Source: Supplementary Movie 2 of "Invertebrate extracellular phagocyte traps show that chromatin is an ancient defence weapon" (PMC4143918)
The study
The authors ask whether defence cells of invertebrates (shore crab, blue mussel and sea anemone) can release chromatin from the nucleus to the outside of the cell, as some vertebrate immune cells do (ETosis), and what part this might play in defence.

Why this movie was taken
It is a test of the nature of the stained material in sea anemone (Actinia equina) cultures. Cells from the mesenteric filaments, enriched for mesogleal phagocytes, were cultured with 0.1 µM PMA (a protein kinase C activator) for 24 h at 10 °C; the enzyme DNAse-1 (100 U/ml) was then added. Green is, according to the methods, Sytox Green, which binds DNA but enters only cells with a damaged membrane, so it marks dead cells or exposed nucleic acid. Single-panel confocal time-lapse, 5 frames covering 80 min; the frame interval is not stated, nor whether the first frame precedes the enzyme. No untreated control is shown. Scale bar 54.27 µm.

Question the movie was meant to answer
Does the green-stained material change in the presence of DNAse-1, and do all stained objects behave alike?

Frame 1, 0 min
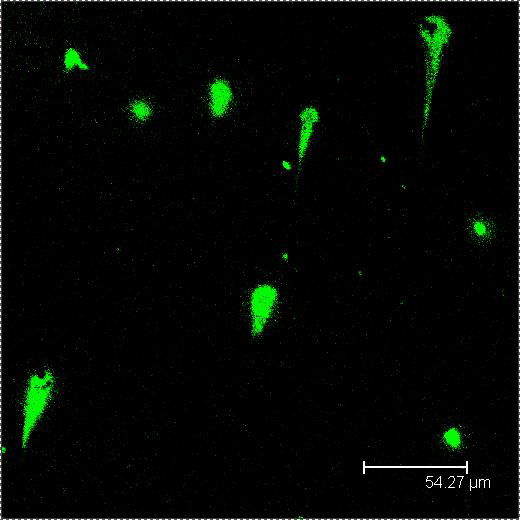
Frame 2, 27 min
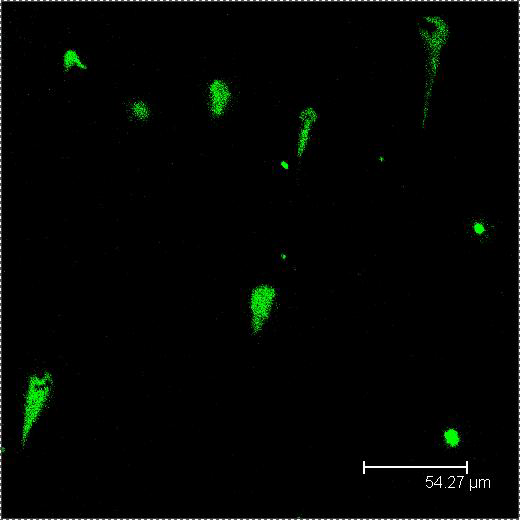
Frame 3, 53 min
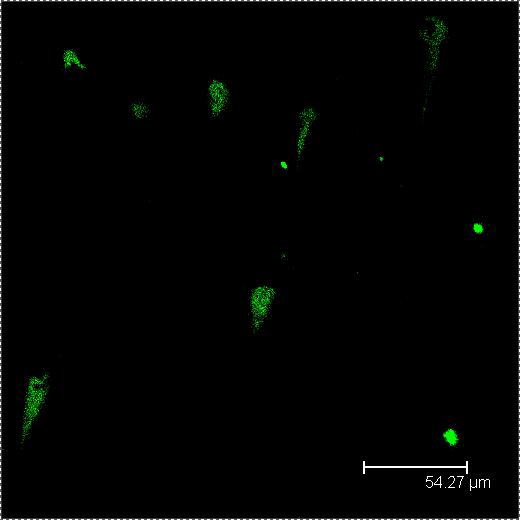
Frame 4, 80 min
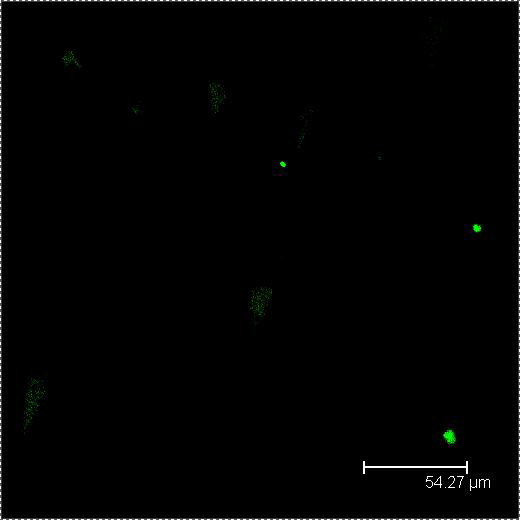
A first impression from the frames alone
Digestion uncovers no resistant nucleus inside any plume. Frames: at 0 min the saturated plume interiors could have hidden a dense nucleus. As they fade, no plume leaves a bright compact core; even the broad ones end as a sparse, evenly grainy residue. Cores like those of the compact bodies are found only in objects without plumes. Inference: in each plume the whole nucleus has probably opened into accessible material, rather than a fringe leaking from a nucleus that stays condensed. The two states look nearly all-or-none here. Limits: a nucleus still sealed in a dye-excluding membrane would be invisible, as would one above or below the focal plane. Whole-nucleus opening fits both active release and rupture.

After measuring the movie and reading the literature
DNA plumes digest away without leaving a nucleus
When a DNA-cutting enzyme acts on sea anemone cells that have spilled DNA, all five plumes in the one movie fade without uncovering a lasting stained nucleus, while three compact bodies nearby fade much more slowly.

What cannot be tested here comes first. Deciding whether the nucleus of a plume opened whole needs a permeant DNA dye, a lamina stain, z-stacks, DNA amounts and an enzyme-free control. None exists in the movie. What can be tested is narrower: does digestion uncover a slowly digested, stained core?

In the anemone movie it does not, in 0 of 5 plumes. All lose saturation by frame 3, and in frame 4 none holds a compact bright area while three compact bodies do. A synthetic 3 µm core at less than half the peak of the faintest of those bodies would have been seen. The observation is confirmed, resting on frames 4 and 5; frame 3 is insensitive in the broad plumes.

The crab movie agrees, with limits. At frame 13, 1 of 36 elongated objects has a bright spot, against 10 of 21 compact bodies. Of 26 broader objects, 3 do; two of these spots look like adjoining separate bodies, which I cannot prove. Since half the compact bodies also fade, only lasting cores are excluded. My first count at frame 16 overstated the test.

The interpretation is partly supported. Several results go against it. Only 3 of 7 anemone objects without plumes persist: two larger ones and two small spots fade, so the anemone contrast is not significant and a fast-digesting core could be missed. The compact bodies are slow rather than resistant; the largest is clearly dimmer in frame 5, which the first reader did not see. 'Nearly all-or-none' should be dropped. Two plume heads hold notches that never stain, and in crab some bodies turn green only late, so an unstained nucleus could stay hidden. One supplementary image shows an ETotic crab cell with a dense stained head beside its spread chromatin.

The paper makes the outcome expected. Its crab micrograph shows a swollen, uncondensed nucleus losing its membrane, its counts keep chromatin-extruding and intact dead cells apart, and compact stained non-ETotic cells are figured. For the anemone it states DNAse sensitivity and shows plumes and percentages, without a digestion series. Nuclear rupture with chromatin swelling is shown in neutrophils, and diffuse ETotic versus dead nuclei in a ctenophore.

What is left as new is small: five anemone plumes, read one by one, that leave no lasting stained core. That fits whole-nucleus opening, whether by active release or by rupture, but does not show it.

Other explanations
1. A sealed, dye-excluding nucleus in the plume head (0.15). For: dark notches at 2 of 5 heads, ring-like heads in Fig. 6g; in crab, five bodies lit up where nothing was stained at frame 1, for example (390,295) at frame 8, 5 px from plume material, so unstained bodies can be present or arrive. Against: neither notch lights up and no new object appears in the anemone movie.
2. A condensed core was there but was digested quickly (0.15). For: spots 7 and 10 vanish; half the crab compact bodies fade by frame 13; Supplementary Fig. 2d. Against: no transient core is seen, but frame 3 is insensitive in the broad plumes.
3. Remnant out of focus (0.1). For: one plane. Against: it must hold for all five plumes while bodies stay in view.
4. Bodies simply start brighter and decay at the same rate (0.15 as sole cause of the contrast; overlaps with the others). For: saturation. Against: model-dependent censored fits give C13 967 in frame 2 to 159 in frame 5, about 6-fold, while P11 falls about 57-fold. Clipping exaggerates the plume figure.
5. Bleaching, gain or focus change rather than digestion (0.1). For: no enzyme-free control, background falls. Against: C8 keeps a smoothed peak of 180 of 223, and tips fade faster.
6. Some compact bodies are debris or other cells, not phagocyte nuclei (0.3 for at least some; not exclusive). This weakens the comparison, not the absence of cores.

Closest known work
Nearest: PMC4143918 (source, opened in passages): same cells and movie; nuclear breakdown shown by TEM for crab, DNAse sensitivity stated for anemone. Left as new: only the object-by-object reading that 0 of 5 anemone plumes uncover a lasting core.
PMC6138659 (passages opened): human neutrophils; lamin B1 layer tears, chromatin swells to fill the cell. Same mechanism shown directly; no digestion test in the passages read.
PMC10998917 (passages opened): ctenophore cells; diffuse ETotic versus Sytox-high dead cells; extrusion of nuclear contents filmed; cites the source as the Actinia report.
PMC8653909 (passages opened): salmon ETs removed by DNase I; endpoint, not per plume.
PMC5282800 (passages opened): slug and snail ETs; morphology, no remnant test found.
PMC7132277 (nuclear envelope rupture in NETosis, known from a citation): could not be opened.

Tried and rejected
Core/rim ratio rises in plumes (P11 1.3 to 4.2 by frame 4) but also in O3 and O5; read as edges fading first over a clipped floor, though it does not by itself exclude a weak central excess. A late 'core' in the P6 box was the neighbouring body C8. Tips fade faster than heads in the plumes sampled. Integrated DNA per plume was dropped because of saturation.
Crab checks: my first count at frame 16 (35 of 36 without a core) was weak because most compact bodies had also faded by then, so I repeated it at frames 10 and 13 with a synthetic control: discs of +100 found in 288/288, +60 in 202/288 at frame 10 and 100/288 at frame 13. Of the five elongated objects above threshold at frame 10, four peak at 57-69 and are 0-4 at frame 16; one spot on a strand, (206,460), rises from 67 to 90. Of 26 broader objects 3 are above threshold at frame 13: in two the spot looks like an adjoining separate compact body, (272,346) and (416,342), but I cannot exclude that it belongs to the plume; the third is grainy. The body at (390,295) appears suddenly at frame 8 outside the original plume edge, not gradually uncovered.

